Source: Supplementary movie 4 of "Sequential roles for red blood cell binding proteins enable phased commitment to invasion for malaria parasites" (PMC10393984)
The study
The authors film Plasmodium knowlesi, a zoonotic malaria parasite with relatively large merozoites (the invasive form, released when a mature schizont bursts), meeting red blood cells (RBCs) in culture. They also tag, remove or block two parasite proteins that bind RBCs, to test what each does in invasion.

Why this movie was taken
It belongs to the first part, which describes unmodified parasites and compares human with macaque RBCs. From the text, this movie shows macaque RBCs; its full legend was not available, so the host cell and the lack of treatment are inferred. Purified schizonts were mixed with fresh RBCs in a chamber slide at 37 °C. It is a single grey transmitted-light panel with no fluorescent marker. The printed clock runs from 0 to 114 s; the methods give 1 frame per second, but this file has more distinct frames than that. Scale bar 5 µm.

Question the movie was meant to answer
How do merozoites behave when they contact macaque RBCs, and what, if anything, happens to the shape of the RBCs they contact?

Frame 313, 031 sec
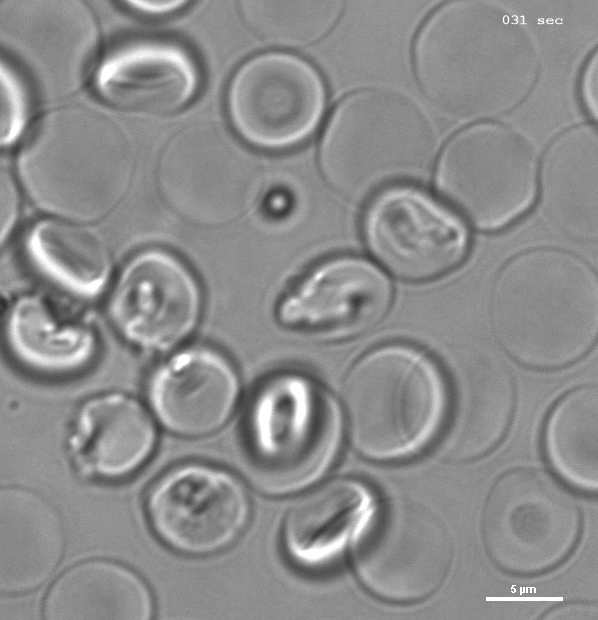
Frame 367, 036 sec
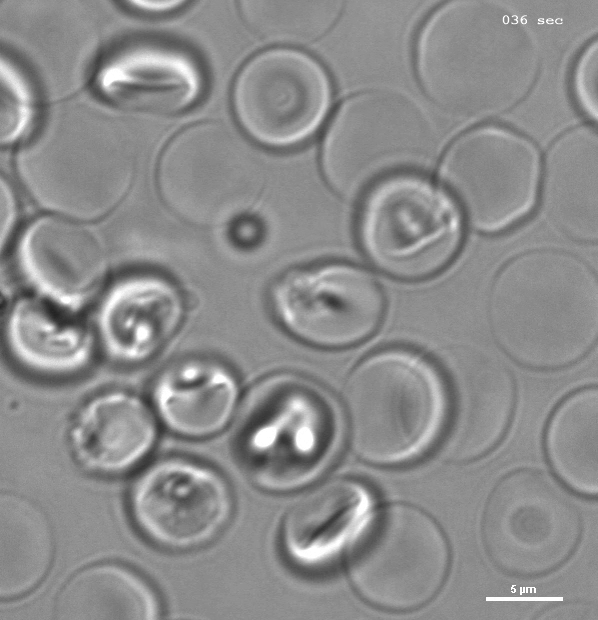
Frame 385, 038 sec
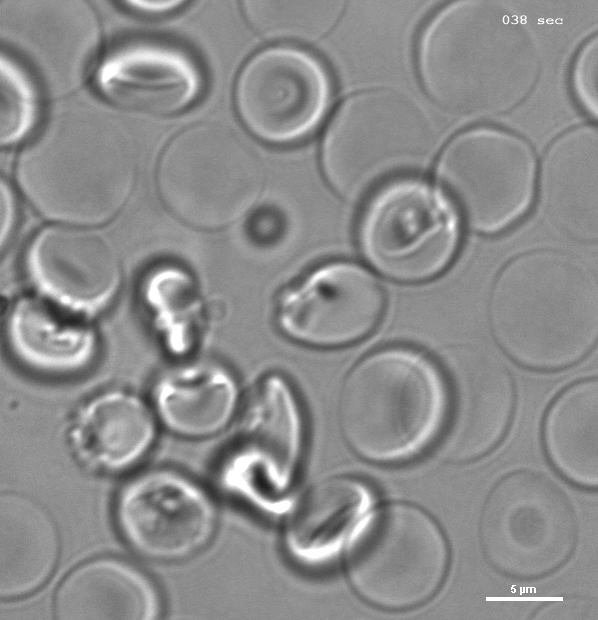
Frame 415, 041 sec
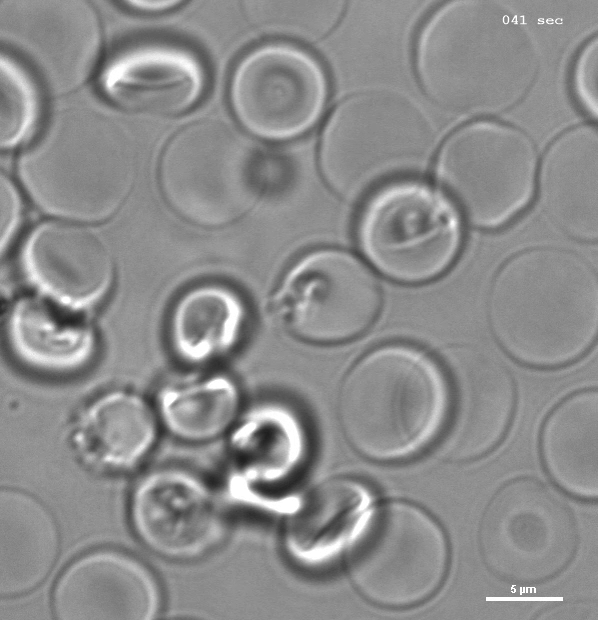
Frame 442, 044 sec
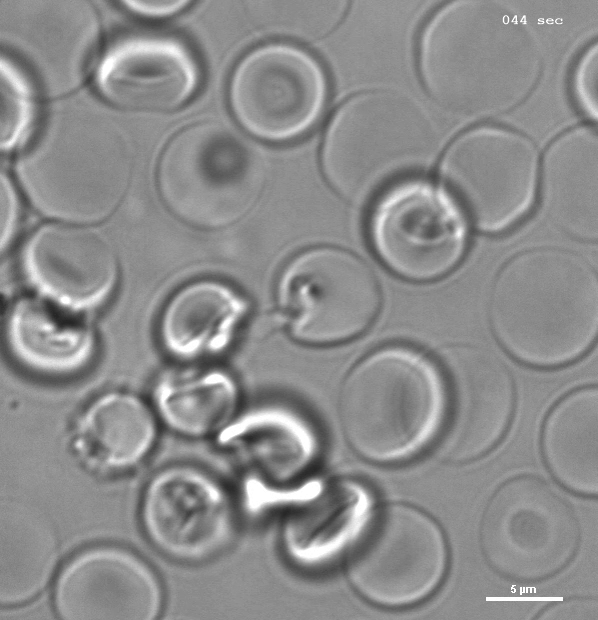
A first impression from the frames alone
Beading begins within a few seconds, on one flank only, and stays there. In the frames, the RBC notched from the start goes from a static notch to beads between about 29 and 31 s. The first folded RBC gains a fringe between about 81 and 84 s. The round pale RBC gains one at about 97-100 s. In each case the fringe sits on the flank that carried the notch or small bodies, and the opposite membrane stays smooth. The earliest example stays one-sided for over 80 s. Established work on P. falciparum describes echinocytosis as a whole-cell response. Fast, local and persistent onset suggests a confined trigger at the contact site, such as local calcium entry, secreted parasite lipid or local skeletal detachment. That cause is inferred.

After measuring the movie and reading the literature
Attacked red cells crinkle first beside their dent
In four of four scored macaque red cells attacked by malaria parasites, the rim broke into beads first on the side already carrying a dent or attached body, while the far side stayed smoother, for over 80 seconds in the one cell followed that long.

The main limits come first. Nothing in this movie is labelled, so entry into the four cells is inferred; one focal plane cannot exclude spicules above and below; and no test here separates calcium, lipid or skeletal release. One human cell in Movie 3 contradicts a general rule: its spicules begin away from the parasite spot, more than a minute after entry, and become whole-cell.

Red cells invaded by merozoites commonly turn for some minutes into spiky spheres, echinocytes. In four of four scored macaque cells the change starts, by eye, on the flank already carrying a dent or attached body. In the notched cell, the notch reshapes from about 24 s; new beads appear beside it at about 29 s and run along the adjacent rim within two seconds. In a second, an attached body gives way to a notch and then, at about 78-81 s, a row of beads there. A third makes a fold and then coarse lobes at 97-100 s. The folded cell is lobed by 64 s, so its 82-84 s fringe is a later expansion, not a sudden onset.

Measured after beading, the sector facing the beads is 1.6 to 5.4 times as rough as the opposite sector in all four cells. The axis is chosen from the same data, so this shows one-sidedness only. Its direction agrees with the earlier dent within about 50 degrees in three cells; the fourth is contaminated by a neighbour, and its beads later lie toward the top. Far rims are not untouched: the notched cell gains kinks and facets, and neighbour contact raises the score in a control. Persistence over 80 s is one of four. A contacted cell also shrank without beads.

In other movies, Movie 1 shows a notch forming where a merozoite entered. One human cell in Movie 5 beads on the flank where a body sat at 110-114; another there, with an inner body, is not seen to bead. Onset thus agrees in one of two human cells.

The best account is ordinary echinocytosis with a focal first phase, entry being the likely but unproven cause. The source paper mentions echinocytosis, but Figs 1 and 3, Supplementary Fig. 1 and the text passages do not say where it begins. Lattice light-sheet work on P. falciparum already times its early start. What remains new is the position, in four cells of one movie.

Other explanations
(1) Whole-cell echinocytosis made to look one-sided by one focal plane, tilt, or neighbours holding the far rim: about 20%. For: notched and folded cells touch neighbours; later far-side kinks; Movie 3. Against: in the round pale cell the free far rim stays at 2.6-2.8 until the end. (2) Mechanical break-up of a fold left by deformation, with no biochemical trigger: about 10%. For: notch-to-lobes sequence. Against: beads spread along adjacent, previously smooth rim in the notched cell. (3) Stuck merozoites or debris: about 3%; beads emerge from continuous rim with no body arriving. (4) Focus, splice or compression artefact: about 2%; no frame jump, early control smooth.

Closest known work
Nearest: PMC8206130 (opened, keyword passages only), P. falciparum in erythrocytes by lattice light-sheet. Same: echinocytosis timed from first undulations (I) to a sphere with 10 or more spicules (III), beginning earlier than previously thought, and triggered even when internalisation is blocked. Different: species; passages read give timing, not the position of the first undulations. Left as new: only that position, relative to the dent, in 4 macaque cells. PMC10393984 (source, opened): general mention. PMC6033891 (P. knowlesi, opened): no match for echinocyt-, spicul- or crenat-. PMC4687929 (opened): echinocytosis as a stage only. PMC4344246 and PMC10113305: abstracts in search results only, not opened.

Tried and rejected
The first automatic tracker with misread centres failed for most cells and was discarded; centres were re-read for a check. Rough-angle onset in the cell beside the smooth RBC was not used because an overlapping neighbour dominates before about 75 s. The upper-right folded cell has coarse lobes and could not be staged; it is not in the count of 4. Stuck merozoites rejected. Movie 3's calcium signal does not settle the trigger. The Fig. 3 asterisk (102 s) could not be used for entry position because it marks what appears to be another cell.

